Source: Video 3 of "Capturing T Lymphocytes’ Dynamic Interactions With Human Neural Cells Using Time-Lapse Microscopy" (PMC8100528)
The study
The authors place activated human CD8+ T cells on cultures of primary human fetal astrocytes or neurons, film them live, track individual T cells, and test how the neural cell type, IL-1β pretreatment and MHC class I blocking relate to T cell behavior.

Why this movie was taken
It is a representative view of the co-culture assay. By file order and legend it is the untreated astrocyte condition; the frames carry no treatment label, and a companion movie shows IL-1β-treated astrocytes. T cells from healthy donor blood, activated for 5 days with anti-CD3/anti-CD28, are labeled with CFSE (green). Astrocytes are labeled with CellTracker Orange CMRA (magenta), which mostly stains cytoplasmic proteins. These are dyes, not activity reporters. Single panel: a 3D view from spinning disk confocal stacks (21 z-slices, 40X, deconvolved), one image per min for about 2 h; the printed clock runs from 0 to 122 min. Filming began 10 to 15 min after T cells were added. Gridlines 20 µm.

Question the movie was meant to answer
How do activated CD8+ T cells move, change shape and interact with untreated astrocytes over about 2 h, and can this be followed for individual cells?

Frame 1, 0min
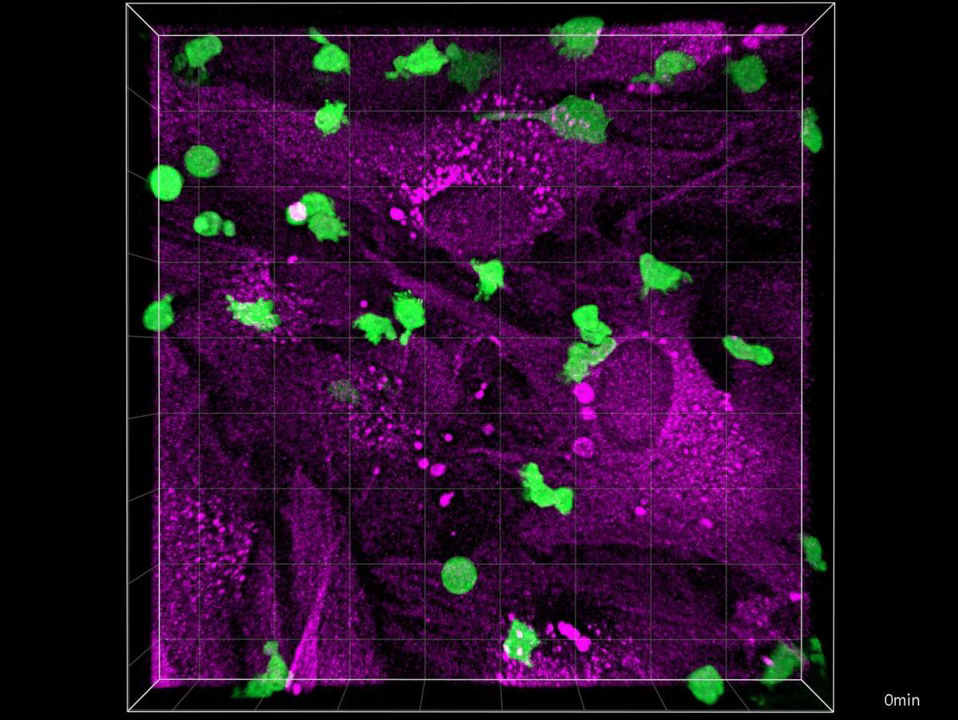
Activated human CD8+ T cells have settled onto a sheet of fetal astrocytes and are already probing it, since this 0 min frame comes 10 to 15 min after they were added. The astrocytes are large, flat, overlapping cells. CMRA fills their cytoplasm, leaving nuclei as dim ovals, and concentrates in perinuclear granules that are probably vesicles or lysosomes.

The T cells, about 10 µm across, normally crawl by pushing actin-rich protrusions forward and contracting a rear uropod. In other systems, integrins such as LFA-1 grip ICAM-1 on the partner cell while T cell receptors sample MHC class I, and strong engagement can arrest the cell. Anti-CD3/CD28 activated these cells regardless of specificity, so few need recognise an astrocyte antigen. The film asks how each one balances crawling, pausing and contact.

The population is already mixed. Several T cells remain smooth spheres, probably weakly attached or unpolarised; many are ruffled or lobed; a few are elongated, and one trails a thin process about 20 µm long across an astrocyte, suggesting a stretched, adherent uropod. Some T cells touch one another. Overlapping CMRA and CFSE signal, as in one bright body within a cluster, could be astrocyte material taken up or simply stacked in depth. Motion and killing cannot be judged yet.

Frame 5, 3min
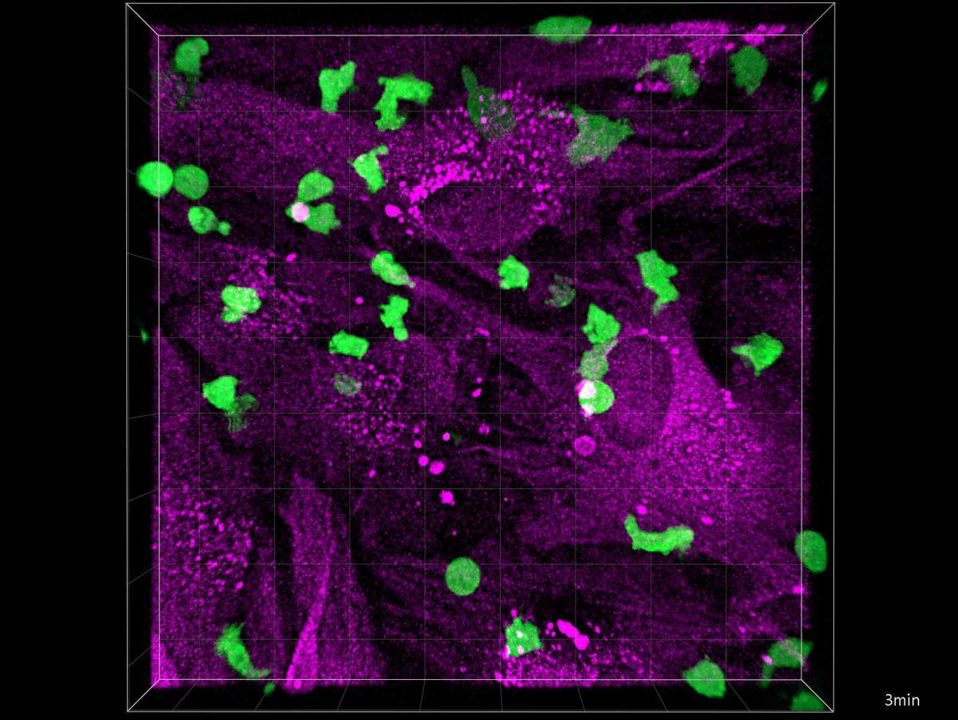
Polarised T cells are now crawling rapidly over an astrocyte sheet that barely changes. The clearest, an elongated cell near the centre, appears to travel about 30 µm toward the lower astrocyte, bending as it goes, while ruffled neighbours shift by roughly a cell diameter. The 0 and 1 min images look identical, so minute-scale speeds are uncertain. The long-tailed cell broadens as most of its tail disappears, fitting retraction of an adherent uropod, probably by myosin contraction.

Spherical T cells keep their shape. One stays nearly in place, and two others come to lie side by side, which could be passive drift. A spiky T cell over perinuclear granules also stays put, so pausing does not require rounding.

Beside an astrocyte nucleus, a round T cell now overlaps two CMRA bodies that were already there, hardly displaced. This favours stacking or contact over uptake at this site. Dim T cells among granules may lie deeper, possibly under astrocytes, or carry less CFSE.

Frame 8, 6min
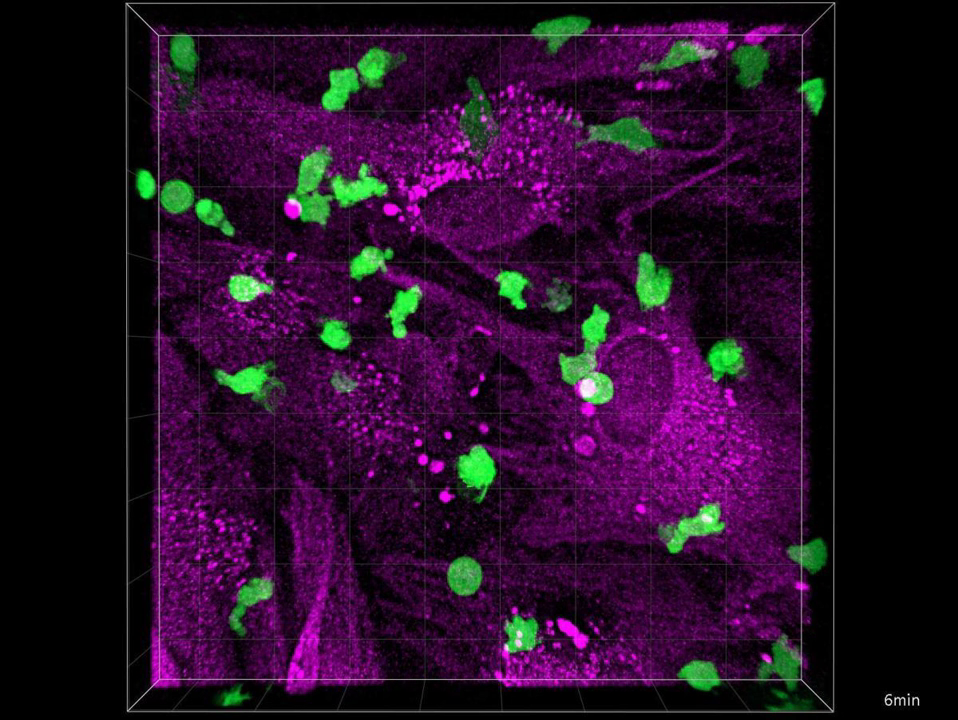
The T cells are switching quickly between shapes while most stay within about one cell diameter of where they were. One lobed cell over perinuclear granules becomes a smooth sphere by 4 min, then puts out a short point by 6 min. Rounding can therefore be a brief pause in polarity, probably as cortical contraction outweighs protrusion, and not only weak attachment as I first suggested. The lone sphere lower down has not changed.

Other cells are actively migrating. One moves about 10 µm onto the granular astrocyte and becomes compact and ruffled, while the bent cell forks, then re-forms as a dumbbell, as if choosing between competing fronts. A bright T cell appears among the CMRA bodies by 4 min, perhaps settling from above. Several dim cells narrow into spindles, possibly squeezing under astrocytes.

CMRA bodies at two T cell contacts now partly clear the CFSE overlap, further favouring contact over uptake. The 4 and 5 min images look identical, so speeds remain approximate.

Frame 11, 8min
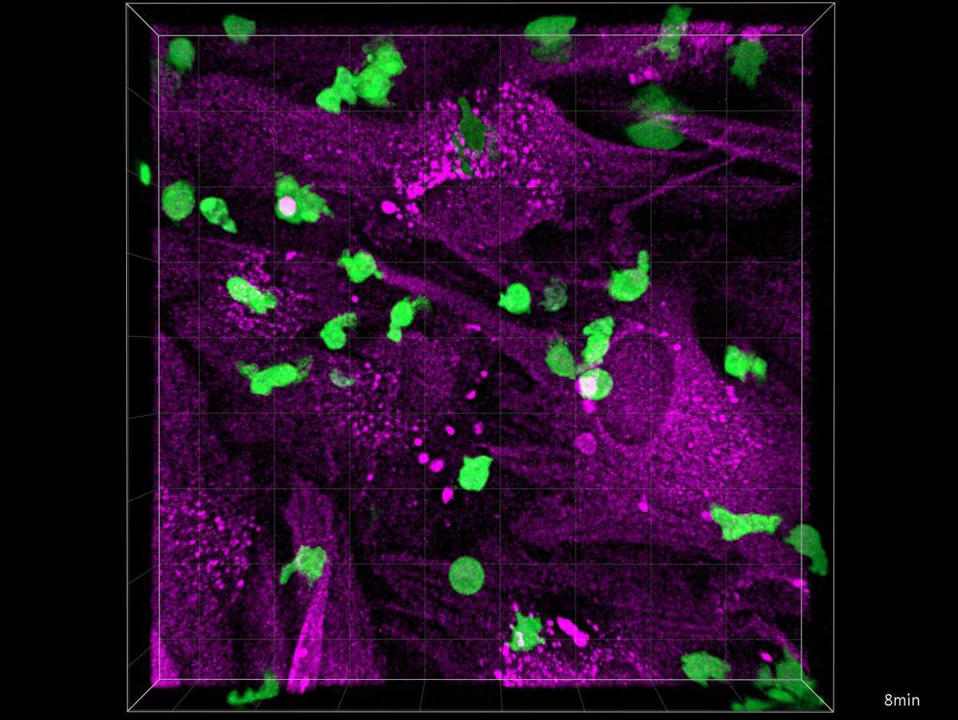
The T cells cycle between rounding and repolarising within a minute or two, and only some turn this into travel. The cell over perinuclear granules retracts its point, becomes a sphere again by 7 min, then stretches into a rod by 8 min without leaving the site. The former dumbbell shortens, then re-elongates about 13 µm farther along the astrocyte, probably by alternating actin-driven extension with myosin-driven rear contraction. Another T cell moves about 15 µm onto a narrow astrocyte process, mostly in the first minute, then slows there. The lone sphere remains unchanged.

In the upper-left cluster, T cells draw together around a CMRA body, which they now overlap fully although it barely moves. My reading of clearing overlap was premature here; this looks like cells sliding across a stationary body, though engulfment is possible.

Two dim T cells now lie against newly distinct astrocyte strands near the upper edge. They may be pushing beneath these processes, but a small focus shift could also explain it.

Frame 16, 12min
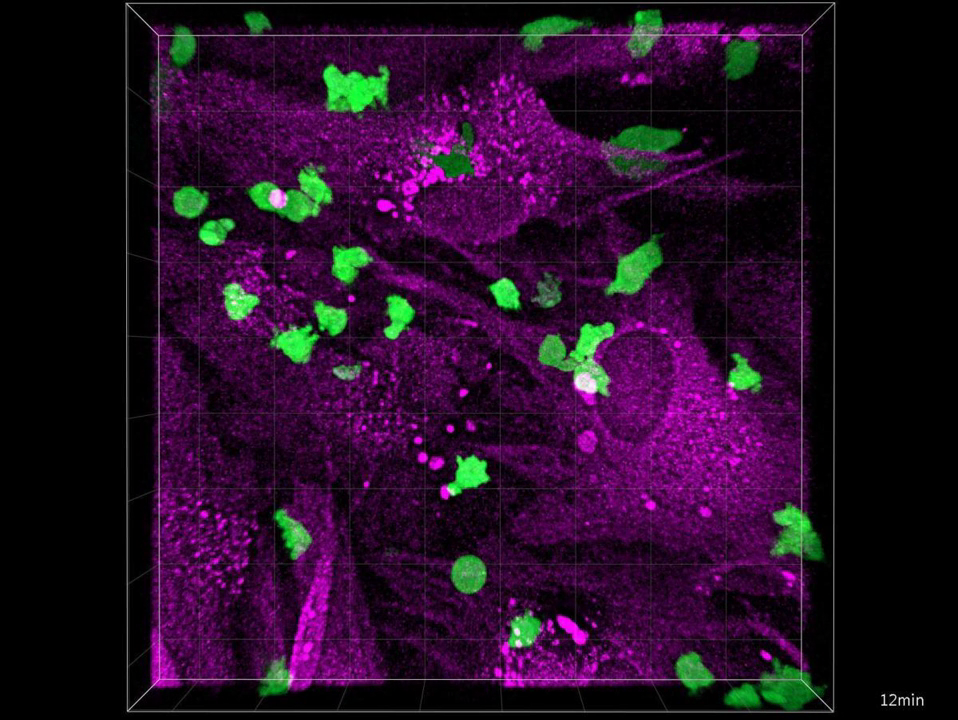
The T cells keep probing vigorously while mostly staying local, and one appears to be squeezing through a tight space. Among the granules of the upper astrocyte, a dim T cell becomes two lobes joined by a narrow waist by 11 min; by 12 min its lower lobe has grown and the upper one has shrunk. This fits a cell pulling its body through a constriction, probably under or between astrocytes, with the stiff nucleus limiting passage, though depth is unresolved.

In the upper-left cluster, the CMRA body is only partly overlapped at 9 min, then fully again, while shifting just 2–3 µm. That favours T cells sliding across it over engulfment. Another T cell extends to a CMRA body, withdraws, and touches it again.

T cell contacts are also reversible: a pair at the top separates, then rejoins. The dumbbell reaches a neighbour at the edge by 9 min, and the cell on the narrow astrocyte process moves off it. The lone sphere remains inactive. Identical 9 and 10 min images blur exact timing.

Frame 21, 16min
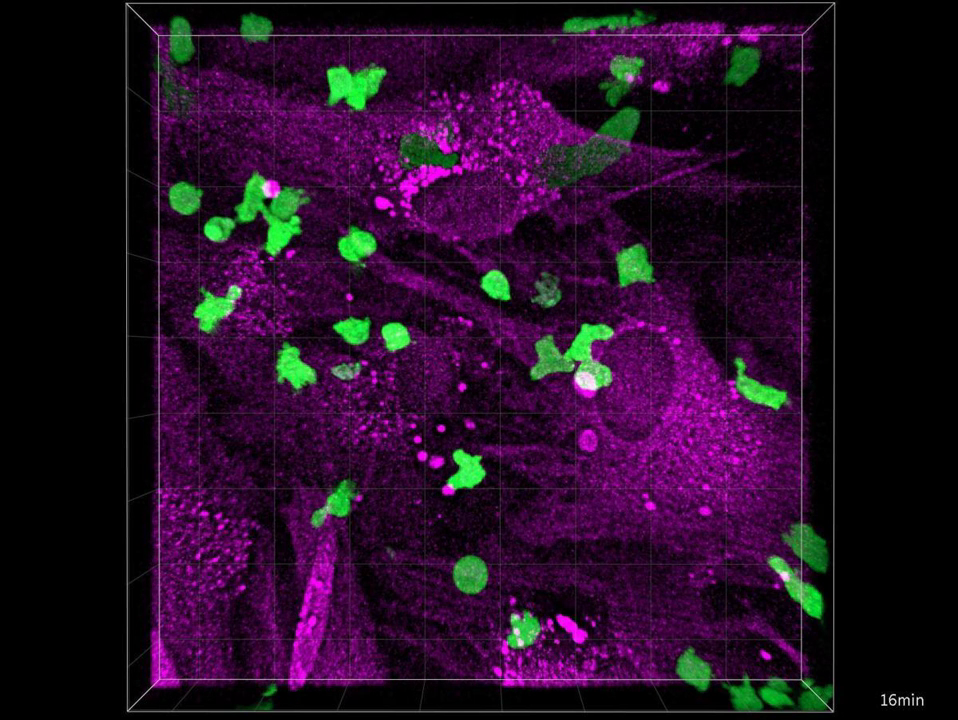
Two dim T cells now give the best evidence so far of migration beneath astrocytes. At the upper strands, one elongates to nearly 30 µm and advances under the astrocyte margin; its leading half is dimmed and speckled by CMRA cytoplasm while the half outside stays brighter, as expected if astrocyte material lies above it. Among the perinuclear granules, the two-lobed cell withdraws its upper lobe by 14 min and expands sideways, and the granules now line its lower edge. It has probably cleared the constriction and pushed granules aside, though depth remains unresolved.

In the upper-left cluster, T cells slide off the CMRA body, which is almost free of CFSE overlap by 16 min. This argues further against engulfment.

Elsewhere, two ruffled T cells round up by 16 min, while a compact cell at the lower astrocyte's far edge elongates and another crosses the tip of a narrow process. The trio beside the astrocyte nucleus holds its contact, although one rounded member spreads, so sustained contact does not freeze shape. Identical 14 and 15 min images limit timing.

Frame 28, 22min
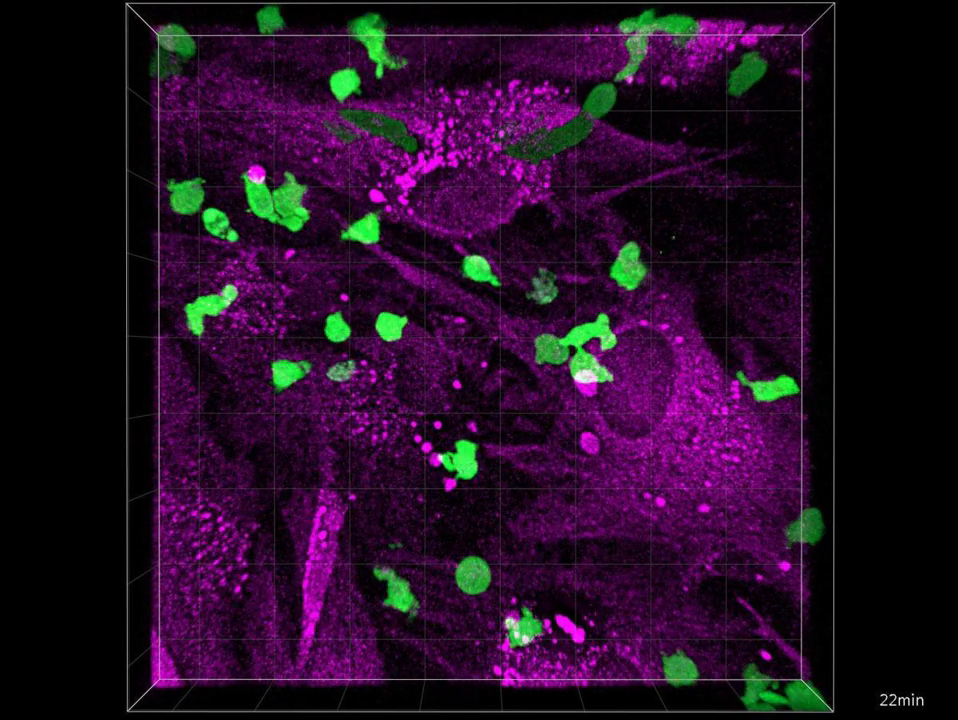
Two T cells are advancing beneath the upper astrocyte, strengthening the case for sub-astrocyte migration. The cell entering at the margin extends roughly 10 µm farther under it, and a waist develops between its thin covered front and a rounded rear still outside. This fits a flexible front leading while the bulky rear, perhaps containing the nucleus, is held at a narrow entrance. The cell among the granules turns away from the astrocyte nucleus and stretches into a spindle, its front speckled by CMRA as granules fill the space it vacates. Its earlier lobe shift was therefore probably probing, not completed passage.

Another T cell leaves the narrow process tip and travels nearly 30 µm in 6 min, while the trio and lone sphere stay put, so speed varies greatly between cells.

In the upper-left cluster, one member stretches outward, then draws back. The CMRA body has moved about 5 µm with a T cell's tip, suggesting adhesion or pushing, not just sliding past it.

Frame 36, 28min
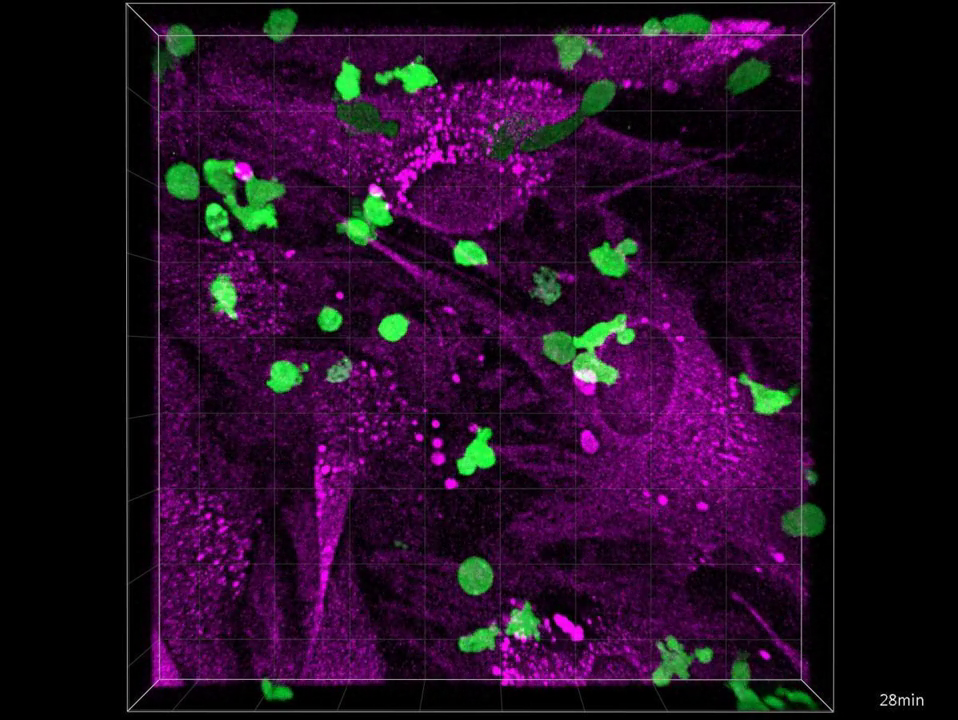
The T cell entering beneath the upper astrocyte has nearly stalled. Its covered front, speckled by CMRA, gains only a few micrometres while its rounded rear stays outside behind a narrow waist. This supports a bulky rear, perhaps the nucleus, limiting entry, although the unmoving oval could be a second cell following. The other dim cell keeps withdrawing its rear from the granules and broadens at the opposite end.

Surface T cells are faster. One crawls over 20 µm beside the lone sphere to reach a ruffled T cell, and the T cell among scattered CMRA bodies moves away, leaving them behind, so that contact was reversible.

Near the upper-left cluster, one T cell spreads, blurs at 27 min, then resolves into two touching bodies by 28 min, one on a pre-existing CMRA granule. A newcomer or one stretched cell fits better than division at this speed. The cluster itself opens into a loop but keeps its CMRA body, which shifts 3–4 µm with it, supporting adhesion.

The trio holds its contact.

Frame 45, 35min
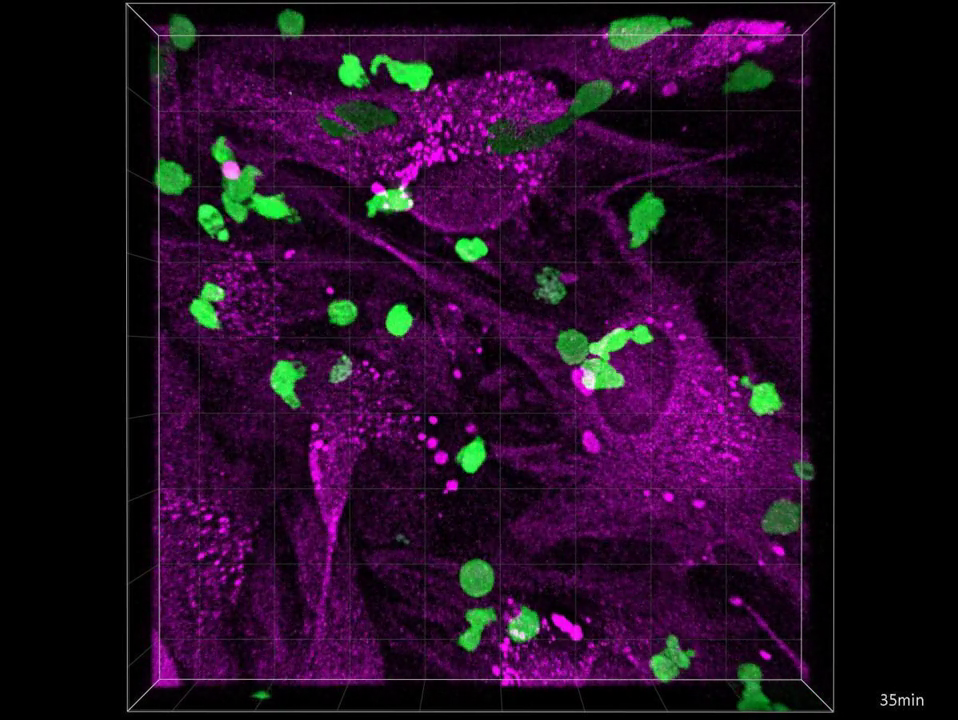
A T cell near the upper astrocyte leaves a contact and then returns to it, so these encounters can be repeated as well as brief. The two touching bodies at 28 min resolve into one irregular cell by 30 min, so they were probably lobes of one stretched cell rather than a newcomer. It pulls off the CMRA granule, polarises along a thin process, then crawls about 15 µm back, ending among granules beside the astrocyte nucleus. Their overlap with CFSE probably reflects crawling over them; uptake is not established.

Beneath the same astrocyte, the entering T cell's covered front thickens but barely advances. Its outer oval keeps its size or grows slightly, so no transfer of cell contents through the waist is evident. The unbroken taper between them fits one cell held at a narrow entrance, though a second touching cell remains possible.

The slender astrocyte at the lower left moves too: its CMRA-bright leading end advances about 8 µm, trailing a thin process.

In the upper-left cluster, the loop closes and one member draws away, then touches again; the CMRA body stays with the group. The trio also stays together, while a lower ruffled cell rounds up. The identical 33 and 34 min images limit timing.

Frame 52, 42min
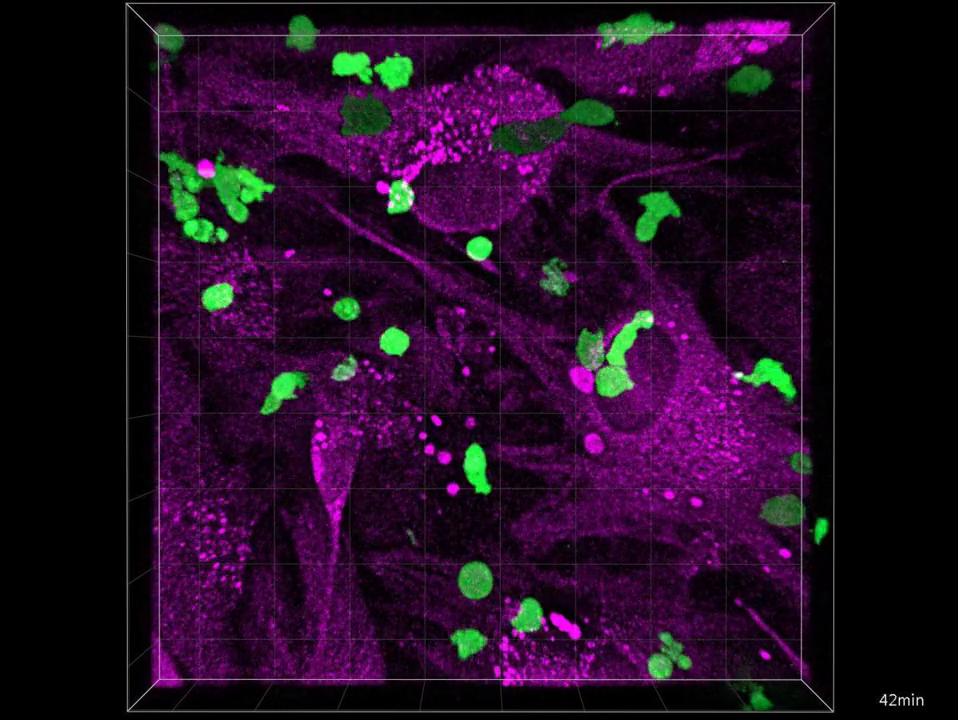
Activated T cells are gathering into a larger cluster at the upper left while several others round up and pause. The round cell beside that group stays smooth through 40 min, then spreads abruptly and joins it by 41 min, with ragged protrusions suggesting renewed actin activity and T cell–T cell adhesion. The CMRA body shifts about 7 µm toward it, further supporting attachment to the moving group.

Beside the upper astrocyte nucleus, a T cell compacts with several CMRA spots still overlapping it. Their persistence and rearrangement make uptake or adhesion more plausible there, though stacking remains possible. In the trio, by contrast, the T cell clears most of its CMRA overlap while group contact persists.

Beneath the upper astrocyte, one dim cell draws in its side lobe and becomes compact. The entering cell hardly advances, and its outer oval pivots without shrinking while staying joined to the covered body through a narrow waist. One cell with its bulk divided across the entrance remains the simplest reading, though two touching cells are possible.

The lone sphere remains inactive. Identical 39 and 40 min images limit timing.

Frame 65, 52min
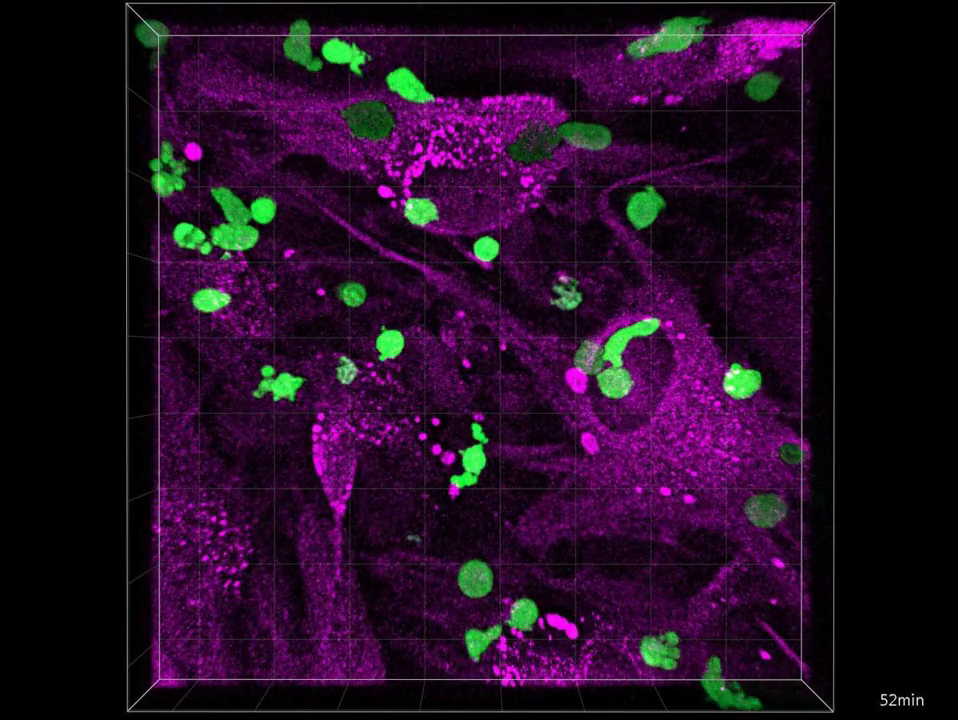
The upper-left T cell cluster is breaking up, so the gathering at 42 min did not last. By 47 min it opens into a group at the edge and another group inward, which compacts around rounded members. The CMRA body loses its CFSE overlap and sits just beside the edge group, so any adhesion to these T cells was reversible.

Beside the upper astrocyte nucleus, the T cell moves about 5–7 µm and the bright CMRA spots over it fade, weakening my case for uptake. At the far side of the sheet, a ragged T cell reels in toward CMRA spots at its thin process and rounds up over them, perhaps through contraction of an anchored tail. Another T cell sprouts beaded projections from 47 min, likely blebs or a fragmenting process; death is not established.

Under the upper astrocyte, the covered body becomes rounder but still meets the outer oval at a narrow waist. Above it, the astrocyte's domed margin pulls back about 8 µm between 51 and 52 min. CMRA granules crowd along the new straight edge, and a neighbouring T cell stretches to meet it. Granules displaced inward rather than lost fit a true retraction, probably an adhesion giving way under tension; nothing shows that a T cell caused it.

